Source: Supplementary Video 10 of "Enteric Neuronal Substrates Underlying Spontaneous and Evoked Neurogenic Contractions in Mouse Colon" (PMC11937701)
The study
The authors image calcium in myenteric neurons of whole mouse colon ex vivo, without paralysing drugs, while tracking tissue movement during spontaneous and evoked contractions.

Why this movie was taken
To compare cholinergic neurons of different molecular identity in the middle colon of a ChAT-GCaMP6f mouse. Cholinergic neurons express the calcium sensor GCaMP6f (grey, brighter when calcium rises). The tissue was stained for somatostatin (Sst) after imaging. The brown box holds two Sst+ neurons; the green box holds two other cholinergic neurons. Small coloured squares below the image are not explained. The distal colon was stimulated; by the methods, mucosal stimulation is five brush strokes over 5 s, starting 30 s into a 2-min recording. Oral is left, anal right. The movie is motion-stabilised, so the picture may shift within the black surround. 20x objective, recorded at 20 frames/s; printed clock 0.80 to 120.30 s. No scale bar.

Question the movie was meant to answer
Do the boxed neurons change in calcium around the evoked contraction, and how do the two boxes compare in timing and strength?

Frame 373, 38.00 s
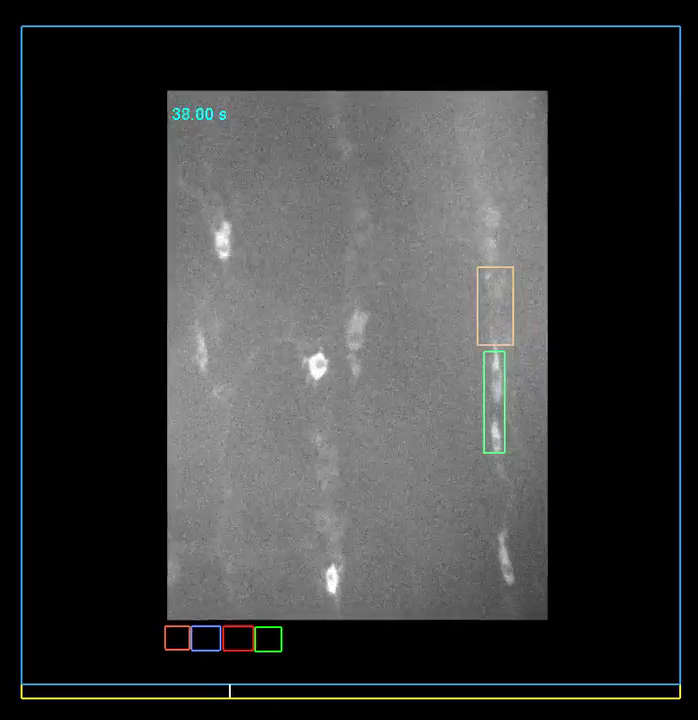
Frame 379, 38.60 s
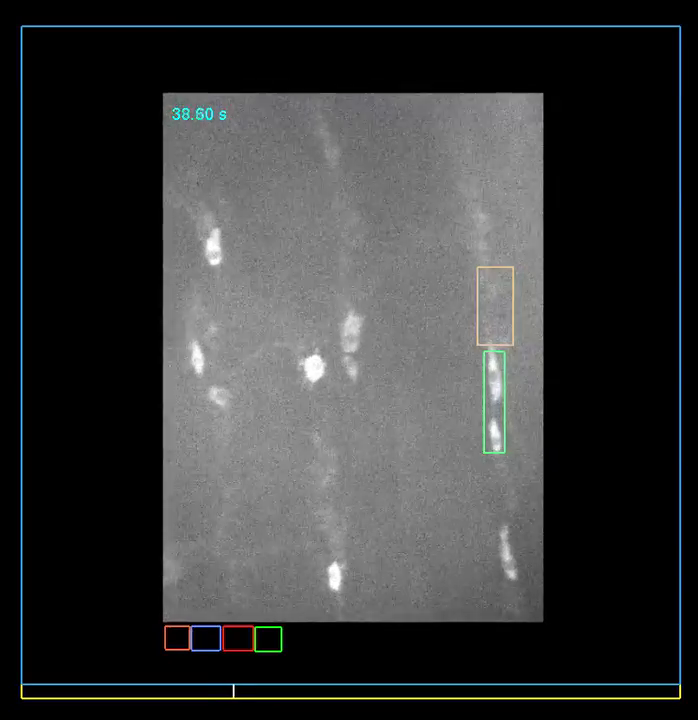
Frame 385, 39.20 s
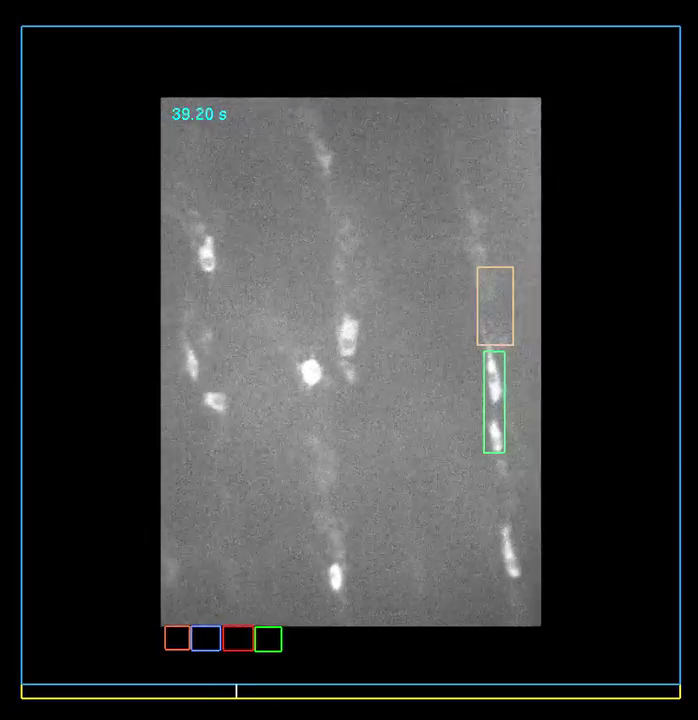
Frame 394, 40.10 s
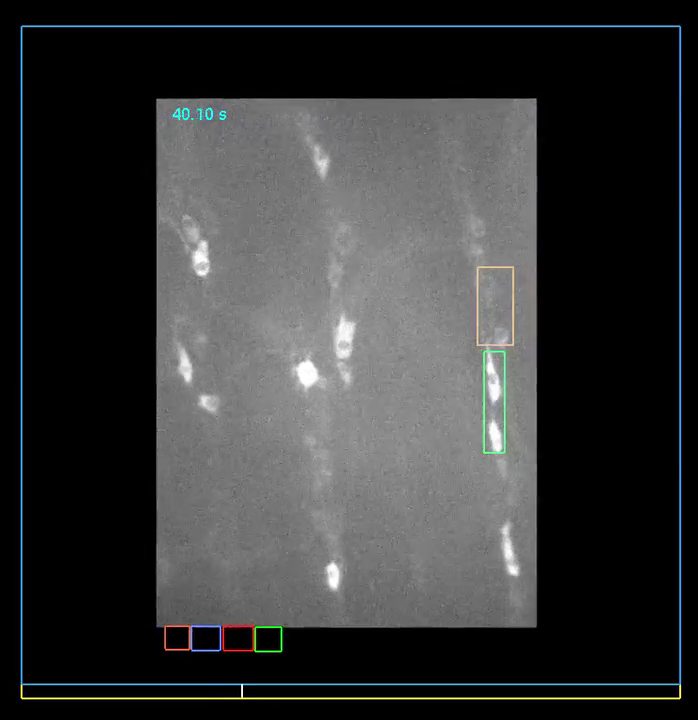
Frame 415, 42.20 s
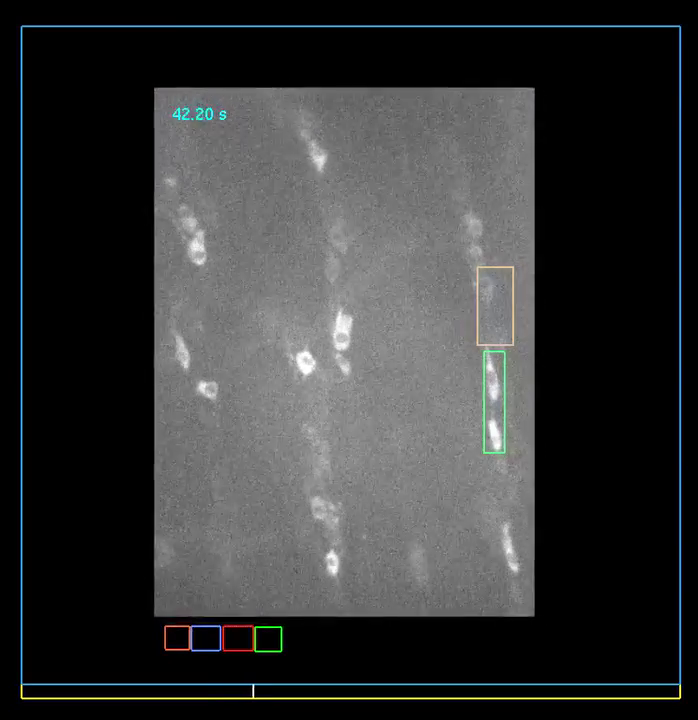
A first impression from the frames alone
Two adjacent cholinergic neurons partly alternate instead of firing together. Frames: both cells are bright at 38.6-40.1 s, then they diverge. At 41.6-42.2 s the large neuron eases while its neighbour is intense. At 45.2 s the large neuron is bright and the neighbour weaker. At 51.8-53.3 s the large neuron has almost shut down while the neighbour stays bright and sharp. Near 59 s the large neuron partly rebrightens as the neighbour wanes, and at 79 and 83 s only the neighbour flares. The cells lie so close together that focus should affect both alike. Inference: they may belong to different functional classes, or one may inhibit the other directly or through an unlabelled nitrergic cell. Both are bright at 48.5 s, so any alternation is incomplete and could be chance.

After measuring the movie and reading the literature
Neighbouring gut neurons stop at different times
In one evoked contraction of the mouse colon, two neighbouring nerve cells started about a second apart, but one stopped about two seconds before the other, which stayed partly active for another 30 seconds; we found no sign that they take turns.

What counts against a larger story comes first: this is one pair in one contraction, the test for alternation found nothing, and the difference in stopping is confounded with position in the tissue.

Both neurons are recruited at the contraction, the large one at 37.4 s and its neighbour at 38.6 s. Between 43.5 and 47 s the neighbour sags while the large cell is high, and at 48-51 s the order reverses. That single exchange suggested alternation. It is within chance: r = -0.14, p = 0.27 raw, and -0.22, p = 0.21 after detrending. Injected alternation of weight 0.5 would have been detected in 82% of trials, but a weak one only in about 60%. Much of the large cell is saturated then, and a roughly 2 Hz alternation cannot be tested at 0.3 s sampling.

The robust event is the end. The large cell half-falls at 51.5 s and both parts of its neighbour at 53.9 s, with two shift models; another analysis gives 52.7 and 54.2 s for the neighbour. By 53.3 s the large cell has finished falling and the neighbour keeps about 72%. Edge sharpness changes little, and the neighbour stays sharp as the large cell fades. It then stays above twice its resting level until about 84 s. The large cell's late recovery is only a return to rest.

Across the field, 9 of 15 bright regions fall at 51.5-52.7 s and 6 of 15 at 53.9-55.4 s. All six late ones are in the middle row and all eight bright outer-row ones are early. Three of five weaker outer-row regions are late, so the row rule is incomplete but not refuted. What sets the time of stopping is untested. That other cells fall with the large one makes a private inhibitory link unnecessary, but nitrergic cells were not imaged.

Staggered stopping is ordinary elsewhere: gaps of 2 s or more in 13 of 21 neighbour pairs in Video 2 and, less securely, 23 of 24 in Video 5. Significant negative correlation appeared in 0 of 21 and 1 of 24, the latter vanishing after detrending, while 2 of 24 others became weakly negative.

The source already reports varied onset and duration (Fig. 4). Fig. 10B marks both cells 'early' and shows them diverging at 23 s; Fig. 5 adds no pair. The remainder is a small lead: 2 of 6 arrowed early cells stopped later than the other 4. Repeat contractions at full rate and bit depth would decide whether it belongs to the cell or to its place.

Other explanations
1. Inhibition of one by the other, directly or through a nitrergic cell (about 4%). For: N's trough at 43-47 s while L is high. Against: correlation within surrogates; injected antiphase of weight 0.5 would be detected in 82% of trials and of 0.7 in all, though 0.3 only in 62%; 8 other regions fall with L. Nitrergic cells are not imaged, so this is not excluded.
2. Row or distance along the tissue rather than cell class (about 30% as the source of the two offset groups). For: 6 of 6 middle-row regions slow, 8 of 8 bright outer-row regions fast. Against: L sits beside the middle row and is fast; three weak right-row regions are slow.
3. Focus or z-motion (about 10% for the 43-47 s dip, under 5% for L's switch-off). For: the authors warn of focus dips, several cells dip at 41-47 s. Against: edge sharpness of L and N changes little; N stays sharp as L fades.
4. Display saturation hides L's plateau, but would delay, not advance, its measured fall.
5. Aliasing: reported 1.9 Hz oscillation is not resolved by 0.3 s sampling.
6. Chance is the default for the single 43-51 s exchange.

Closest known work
Nearest: PMC11937701 (source, opened): same field; cholinergic neurons in one ganglion differ in onset and duration. Left as new: only that cells marked 'early' stop at different times (4 of 6 arrowed cells early, 2 of 6 later), visible in Fig. 10B but not stated in passages read.
PMC4639702 (opened in part): GCaMP3 imaging of mouse colon; staggered activation within ganglia, and nitrergic neurons that start or fall silent at onset. No reciprocal ChAT pair in the part read.
PMC12487589 (opened by keyword): heterogeneous profiles and pairwise correlations among ChAT-GCaMP neurons, spontaneous activity and glial S100B.
PMC7418536 (opened by keyword): viscerofugal units share a 2 Hz burst pattern with partial contributions; electrical recordings.

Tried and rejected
Alternation by correlation with surrogates, raw and detrended: no effect for this pair. In mmc5, 7 of 24 neighbour pairs had r < 0, 4 below -0.3, lowest -0.84 (p < 0.01); these came with slow opposite trends, and the lowest became 0.02 after detrending. Fast lagged correlation at 40-51 s gave -0.31 and +0.45 at neighbouring lags, uninterpretable at this sampling. Low template scores for the bottom-middle and some outer cells were checked with fixed discs: offsets agreed within 0.3 s. Defocus and saturation were rejected as causes of L's switch-off. One near-duplicate frame pair only. My first draft said the fast group spanned all three rows; the counts do not support that for the middle row, and it is withdrawn.

